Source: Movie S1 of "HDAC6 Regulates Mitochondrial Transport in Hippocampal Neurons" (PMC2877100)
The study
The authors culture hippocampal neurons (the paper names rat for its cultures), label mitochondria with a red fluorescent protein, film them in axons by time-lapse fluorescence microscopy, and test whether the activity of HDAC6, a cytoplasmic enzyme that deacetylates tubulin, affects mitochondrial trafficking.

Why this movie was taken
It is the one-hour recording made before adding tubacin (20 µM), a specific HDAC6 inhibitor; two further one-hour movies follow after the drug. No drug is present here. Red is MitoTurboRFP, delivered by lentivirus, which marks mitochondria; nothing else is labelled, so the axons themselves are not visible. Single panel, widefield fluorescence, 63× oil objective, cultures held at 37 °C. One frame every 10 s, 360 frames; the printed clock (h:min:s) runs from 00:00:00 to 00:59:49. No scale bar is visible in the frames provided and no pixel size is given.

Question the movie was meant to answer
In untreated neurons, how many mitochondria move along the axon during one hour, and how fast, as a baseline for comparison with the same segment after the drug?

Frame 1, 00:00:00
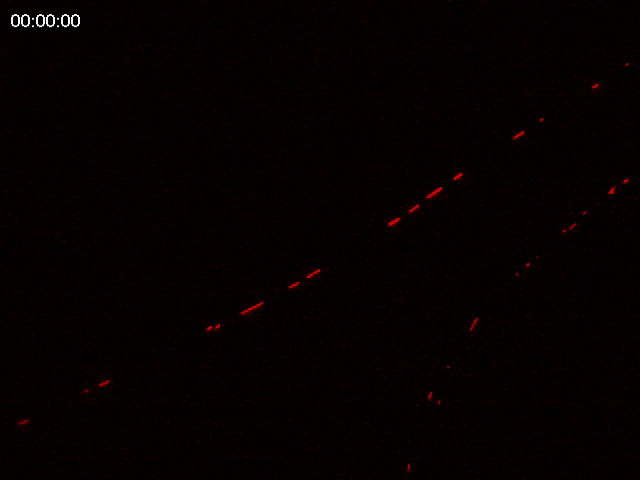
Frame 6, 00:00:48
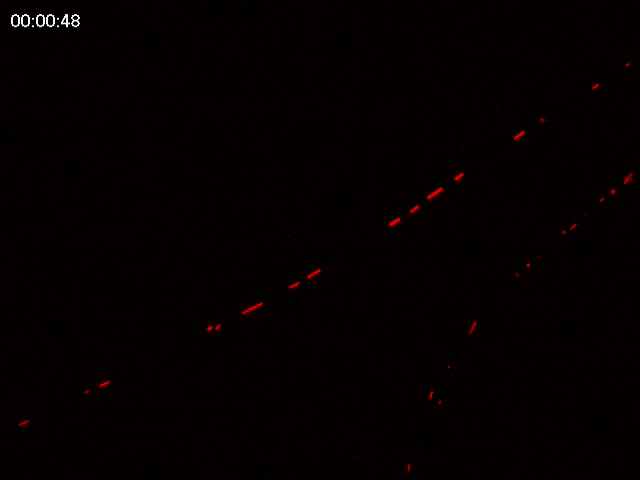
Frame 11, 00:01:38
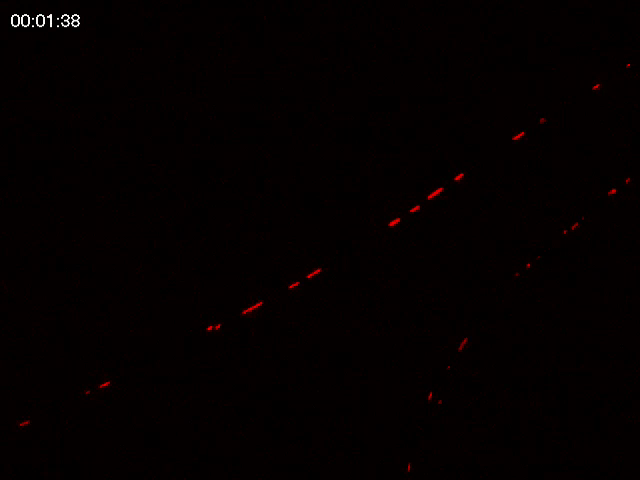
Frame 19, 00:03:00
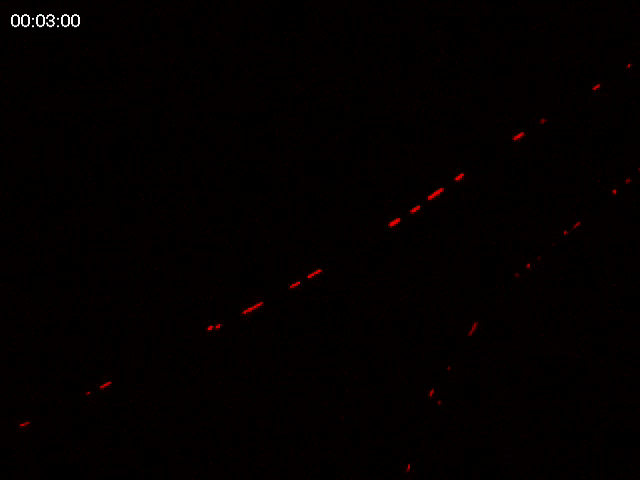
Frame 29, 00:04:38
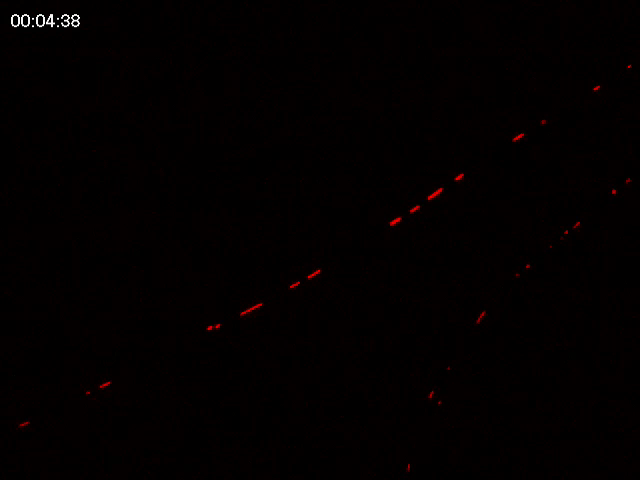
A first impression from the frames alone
Directed traffic is not steady during the drug-free hour: nearly all long runs come after about 24 min. The frame-by-frame log gives twelve long runs. Only one (curving axon, about 07:20) precedes 24:40. The other eleven fall in the remaining 35 min, and all five in the straight axon come after 25:00. Before that, movement is mainly the large rod's back-and-forth and one slow stop-and-go mitochondrion. If twelve independent runs were spread evenly, one or none in the first 24-25 min would be expected in only about 2% of cases; convoys are not independent, so this overstates the strength. Bleaching should hide faint movers late rather than reveal them, so it is an unlikely cause. Neurons recovering from handling, waves of mitochondria released from outside the field, or a response to illumination could raise traffic without any drug. If the rise continued, it could mimic or mask a drug effect in the next hours.

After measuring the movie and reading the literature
Late mitochondrial traffic is in one axon only
In this untreated hour one axon shows no cross-field mitochondrial journey in the first 25 minutes and then four, but the neighbouring axon already has 3 of its 10 long runs in that time, so these few events do not establish a general rise in traffic.

What could not be tested comes first: no vehicle-only recording exists, runs were read unblinded, and the numbers are small. With 14 runs a threefold rise would be detected only half the time, and with four runs never.

The question was whether mitochondrial traffic in untreated axons switches on about 25 minutes into the drug-free hour. In the straight axon 4 of 4 cross-field runs come after that point, three leftward and one rightward. A detector that finds these returns nothing earlier. Synthetic movers placed early are recovered as well as late ones, except at the faintest level, where most are missed at any time. Repeated frames and bleaching do not explain the silence; focus is slightly softer in the first minutes. One short early movement had been missed.

The curved axon is different: 3 of its 10 long runs are early. A bright rod leaves down one branch, a faint mitochondrion crosses the field at frames 44-62, and another climbs the other branch over frames 60-131, with pauses. The first reader set two of these aside. Counting all runs of at least 150 pixels, 3 of 14 are early (p=0.11; 0.58 with no chosen cut), and the curved axon alone is flat.

One result speaks against this. If slow runs are dropped throughout, 1 of 11 is early (p=0.027), though 0.12 after allowing for the choice of cut. The straight axon's moving signal also rises through the hour. So chance clustering is the simplest account, about 0.68 likely, and a moderate real rise is not excluded. That the straight axon differs from its neighbour is not shown either (p=0.51).

In three other drug-free hours 7 of 12 clear onsets are early; one hour is late-weighted and one early-weighted.

For the drug comparison, moving signal in the shared stretch of this one axon is 0-5 per mille before, 17 in the first ten minutes after, then 10-29 without a steady climb. That is a step rather than a drift; its cause is untested, because the break and field shift are uncontrolled.

The paper plots this axon, mirrored, in Fig. 1A, where visible runs are late, and reports hourly means only; Fig. 3 does the same for two other drug-free hours. The nearest opened paper, PMC2467486, binned speeds every 15 minutes before drug, and its text describes no baseline rise. What is left is a count from one axon.

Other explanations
1) Real local rise in the straight axon (about 0.2). For: 0 then 4 crossings, detectability matched. Against: p=0.12-0.15; not significantly different from the curved axon (Fisher p=0.51), which also means axon-specificity itself is unproven; both directions appear, so not one upstream release.
2) Culture-wide rise from handling recovery or light (about 0.07). For: fast runs in both axons together are 1 of 11 early; S10 is late-weighted. Against: three long curved-axon runs and edge traffic in the first 10 min; S13 early-weighted. A weak effect is not excluded.
3) Hidden early runs (about 0.05). For: spike-in recovery at peak 4 is poor everywhere and lowest early; slightly wider spots early. Against: epoch-independent at peak >=6; a faint early crossing was seen.
4) Separate question, a continuing drift that mimics the tubacin effect: unlikely (<0.05) for this one axon. In the shared stretch (shift 109 px, r=0.85) moving signal is 0-5 per mille in S1, 17 in the first 10 min of S2, 11-27 through S2, 10-29 in S3 (S2-S3 alignment r=0.93): a step, not a climb. Gap and field shift are uncontrolled.

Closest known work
Nearest opened: PMC2467486 (passages; its figures could not be viewed): same group and preparation; mean speeds of directionally moving mitochondria in 15-min bins for 2 h before and after dopamine, moving fractions in the first and last 15 min. Same: time-resolved drug-free baseline. Differs: speeds, not run counts; pooled cultures; the passages mention no pre-drug rise.
PMC4865487 (passages opened): 65 +/- 5 mitochondria leave the soma per axon in 2 h, with pausing, reversal, fission, fusion; no test of steadiness in what I read.
PMC6579510 (abstract only) and PMC3425572 (abstract only): pauses of single mitochondria; HDAC6 inhibition and transport.
Left as new: only the count for one axon, 0 of 4 crossings before 25 min, which does not establish a rate change.

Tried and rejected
The line detector was too permissive on the curved axon (spurious lines off bright edges), so that axon was read by eye and not blind. Amplitudes interpolated along tracks were unreliable for the two faint straight-axon runs and are not used, so I cannot say exactly where those runs sit relative to the spike-in amplitudes. S7, S10 and S13 are cluttered; only clear tracks counted. Display gain as the cause of the S1-S2 step was checked: S2 background is about 3 times higher but static peaks are similar (157/148 against 143/132).

